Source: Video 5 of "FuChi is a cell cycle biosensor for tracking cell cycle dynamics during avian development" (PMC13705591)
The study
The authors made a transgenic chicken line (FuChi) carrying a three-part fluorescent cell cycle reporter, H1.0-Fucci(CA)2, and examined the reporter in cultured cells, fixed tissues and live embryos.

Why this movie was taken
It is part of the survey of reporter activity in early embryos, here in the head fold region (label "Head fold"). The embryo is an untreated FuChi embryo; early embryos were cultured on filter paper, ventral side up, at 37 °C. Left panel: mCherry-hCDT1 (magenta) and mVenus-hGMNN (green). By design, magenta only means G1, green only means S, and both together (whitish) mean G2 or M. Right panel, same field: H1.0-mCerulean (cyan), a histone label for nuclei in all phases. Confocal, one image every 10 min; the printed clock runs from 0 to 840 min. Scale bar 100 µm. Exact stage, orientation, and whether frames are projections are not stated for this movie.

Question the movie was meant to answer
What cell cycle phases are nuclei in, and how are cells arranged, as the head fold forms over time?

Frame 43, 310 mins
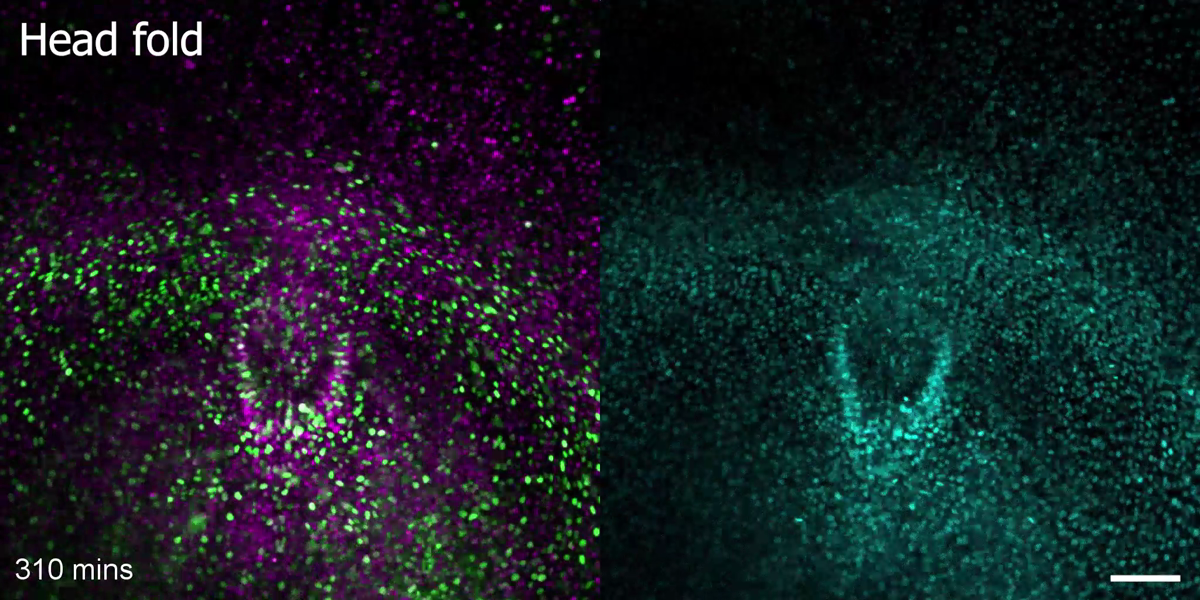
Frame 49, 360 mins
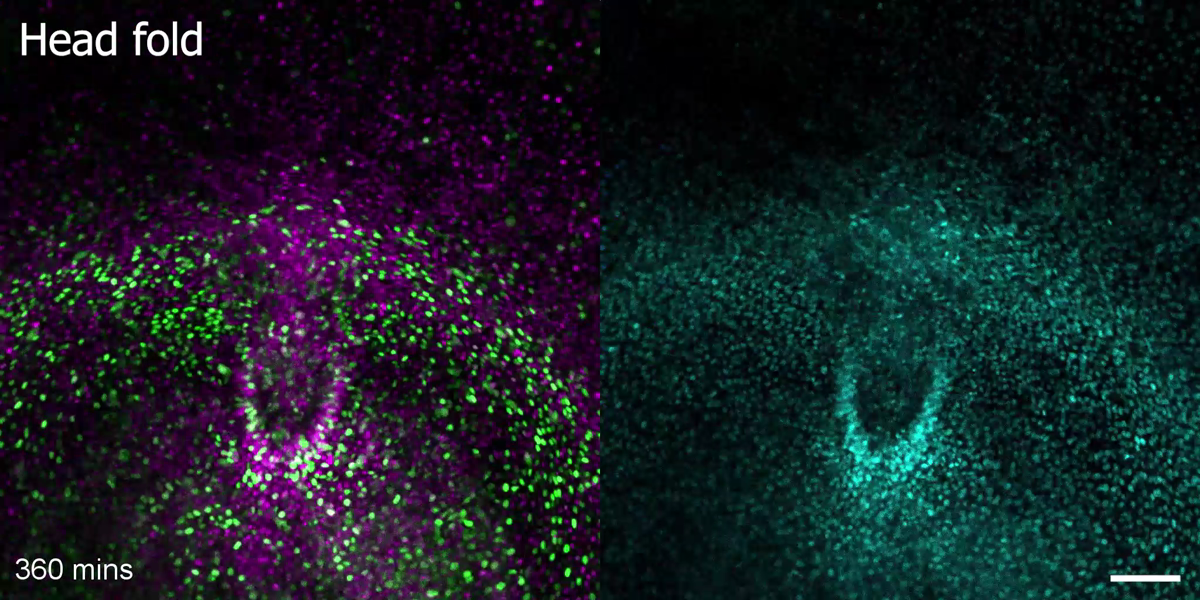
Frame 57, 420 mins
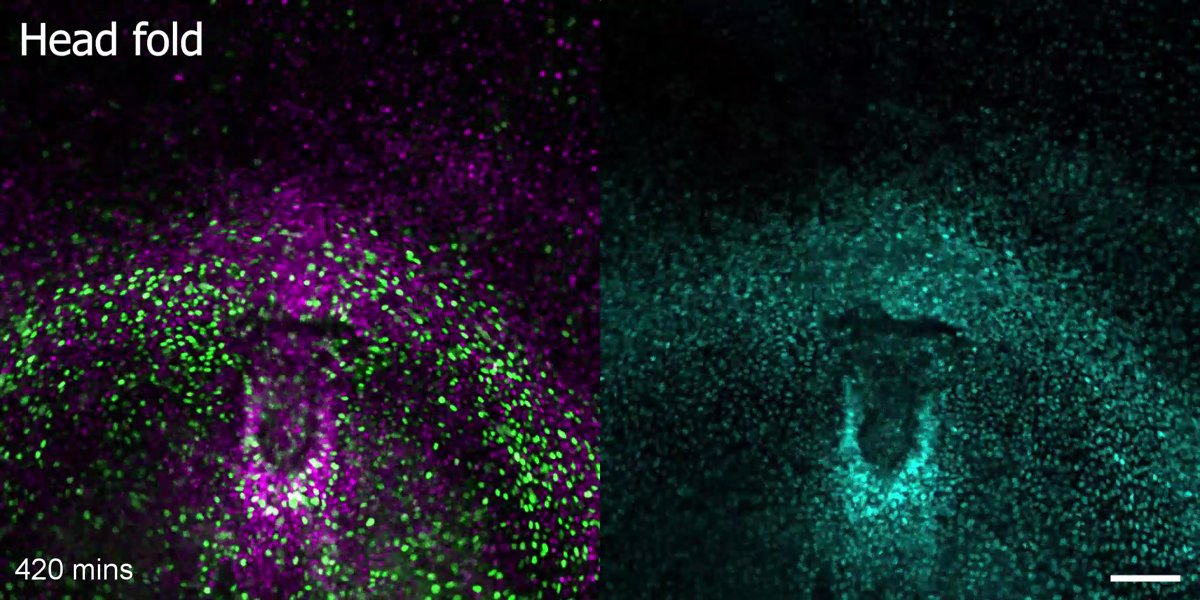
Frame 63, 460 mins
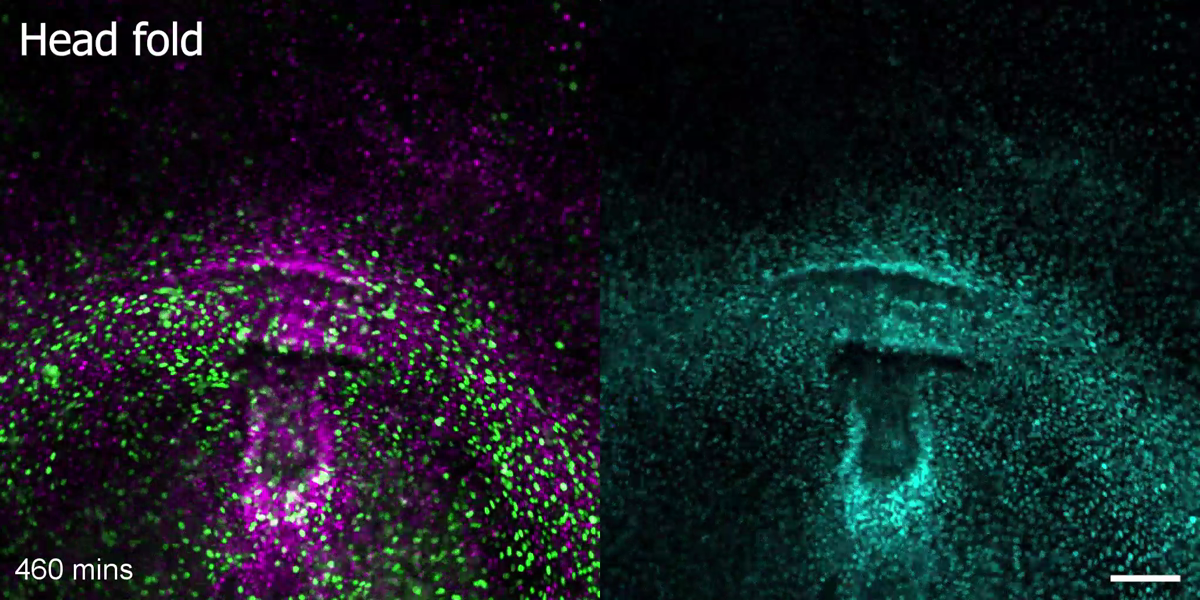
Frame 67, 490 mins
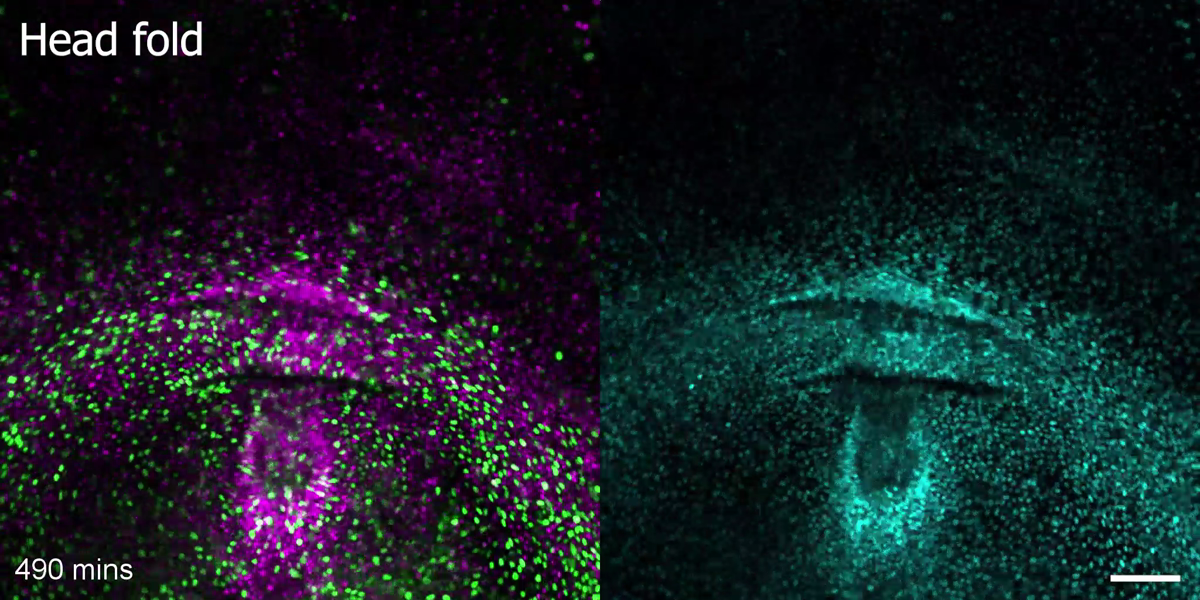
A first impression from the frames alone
Foregut-entrance candidate seems to open as two voids flanking a G1-rich midline bridge, which then gives way. Seen: at about 380-400 min the nucleus-poor space is not one slit. Two dark patches lie either side of a CDT1-positive midline strip that still joins the U to the anterior tissue. By 420 min they form one continuous transverse slit across the midline. Seen later: the lip's midline dips tailward between two shallow arches (about 570-620 min). Inference: midline tissue may be attached differently, for example endoderm held to prechordal plate or notochord, so separation begins beside the midline. The notes treat the slit as a single opening. A curved sheet crossing one optical plane could also give two patches.

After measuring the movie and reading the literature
Foregut slit's midline "bridge" may be blur
In one chick embryo, three successive images show the head's dark transverse fold as two patches beside the midline before it becomes one slit, but the strip between them has unusually few sharp nuclei and may be blurred glow rather than a tissue bridge that breaks.

The test that would decide this, a z-stack or section at the paired stage, does not exist in the material, and no other opened movie covers the event (0 of 3). Everything below is one event in one embryo.

As the chick head forms, endoderm beneath it folds to make the entrance to the foregut; that the slit seen here is that entrance is itself inferred. The first reader proposed that it starts as two holes beside a G1-rich midline bridge that then gives way.

Seen: in all three independent images of the stage (380 to 400 min; frame 54 is a repeat) dark patches flank a brighter midline, and by 410-420 min one slit crosses it. Midline cyan falls steadily from 0.68 to 0.29 over frames 52-59. The left patch, however, was already dark at frame 47 and barely changes, so only the right and middle clearly open. In any single image, a two-trough pattern this strong occurs at 9-17% of other positions. The later tailward dip is real, about 26-39 µm at frame 87, but follows a roughly flat slit at frames 67-68.

The bridge's signal is dominated by CDT1, though nuclei there were not counted. In two of three images its fine nuclear texture is at the 1st percentile for its brightness in cyan, and at the 4th and 1st in mCherry. This suggests light from above or below the imaged depth. It is not proof: relative to brightness, the bridge resembles anterior midline tissue, so densely packed cells might look equally smooth; frame 52 is not extreme; and the right patch varies from smooth to sharp with small window shifts.

The account I favour, at about 60%, is a curved sheet passing through the imaged depth, with a midline ridge and blurred midline light hiding the centre at first. A second arc appearing across its full width within one interval and depth-limited patches in the light-sheet movie fit this. The slit's constant width for about 80 min, before it spreads, does not. Uneven nuclear density is the main rival. A tether that delays midline folding is neither shown nor excluded; no break or recoil is seen.

The passages read in the paper use the movie only to show cycling nuclei in the head fold; Fig 4 could not be opened. The nearest opened paper describes notochord attached to gut endoderm in human embryos. The finding is best kept as a caution about reading tissue bridges from one depth.

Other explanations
1. Uneven nuclear density, about 20%: the left patch is a sparse zone present from frame 47, and only the right and middle truly open. For: left value hardly changes over frames 47-59; the two-trough score is met at 9-17% of other positions. Against: both patches lie where the slit persists, in three successive images.

2. Real midline attachment that delays opening (endoderm held to prechordal plate or notochord), about 10%. For: midline is last to darken; signal is CDT1-dominated; smooth texture is compatible with dense midline tissue. Against: gradual fading with no visible break or recoil; the slit is roughly flat at frames 67-68 and the dip develops later, so the dip is not a simple remnant. Attachment itself is untested: no membrane, matrix or depth data.

3. A short true delay of midline folding without special attachment, about 7%. Not separable from the best explanation without depth.

4. Splice, repeat or refocus artefact, under 5%. Near-duplicates exist; mean brightness and sharpness show no jump at frames 52-57.

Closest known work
Nearest opened: PMC6197658 (passages), human notochord: the notochordal process is incorporated into the endodermal gut roof and later detaches. Same: midline axial tissue joined to gut endoderm. Differs: fixed human sections, no foregut opening sequence; the authors say human differs from chicken and mouse.

PMC5007377 (passages opened), chick anterior intestinal portal as putative heart organiser. Same structure as the one suspected here; differs: expression and grafts, no account of how the opening starts.

PMC3398925 (not opened; abstract opening), mouse ventral foregut fate map with lateral territories: fate, not opening.

PMC13228638 (opened): short record, no matching passage.

What would be left as new: a two-patch onset of the chick foregut fold, if real. Ten searches found no report, but the classical chick literature is largely outside this index, so that is weak evidence.

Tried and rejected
Two-trough scores against within-frame null positions: not significant in any of frames 52, 53, 55. Texture without brightness matching: ambiguous, relative texture of bridge close to anterior midline. Brightness-matched texture: low in the bridge in 2 of 3 images, inconsistent in the right patch. Slit-width tracking: flat to frame 63, so it does not support plane crossing during the paired stage; its centre tolerance also spans the bridge, so it cannot test continuity. Patch registration: medial and tailward motion, unable to separate depth change from in-plane motion. S4 (head fold out of field), S11 (stops at HH5) and S6 (somites) cannot test repetition.

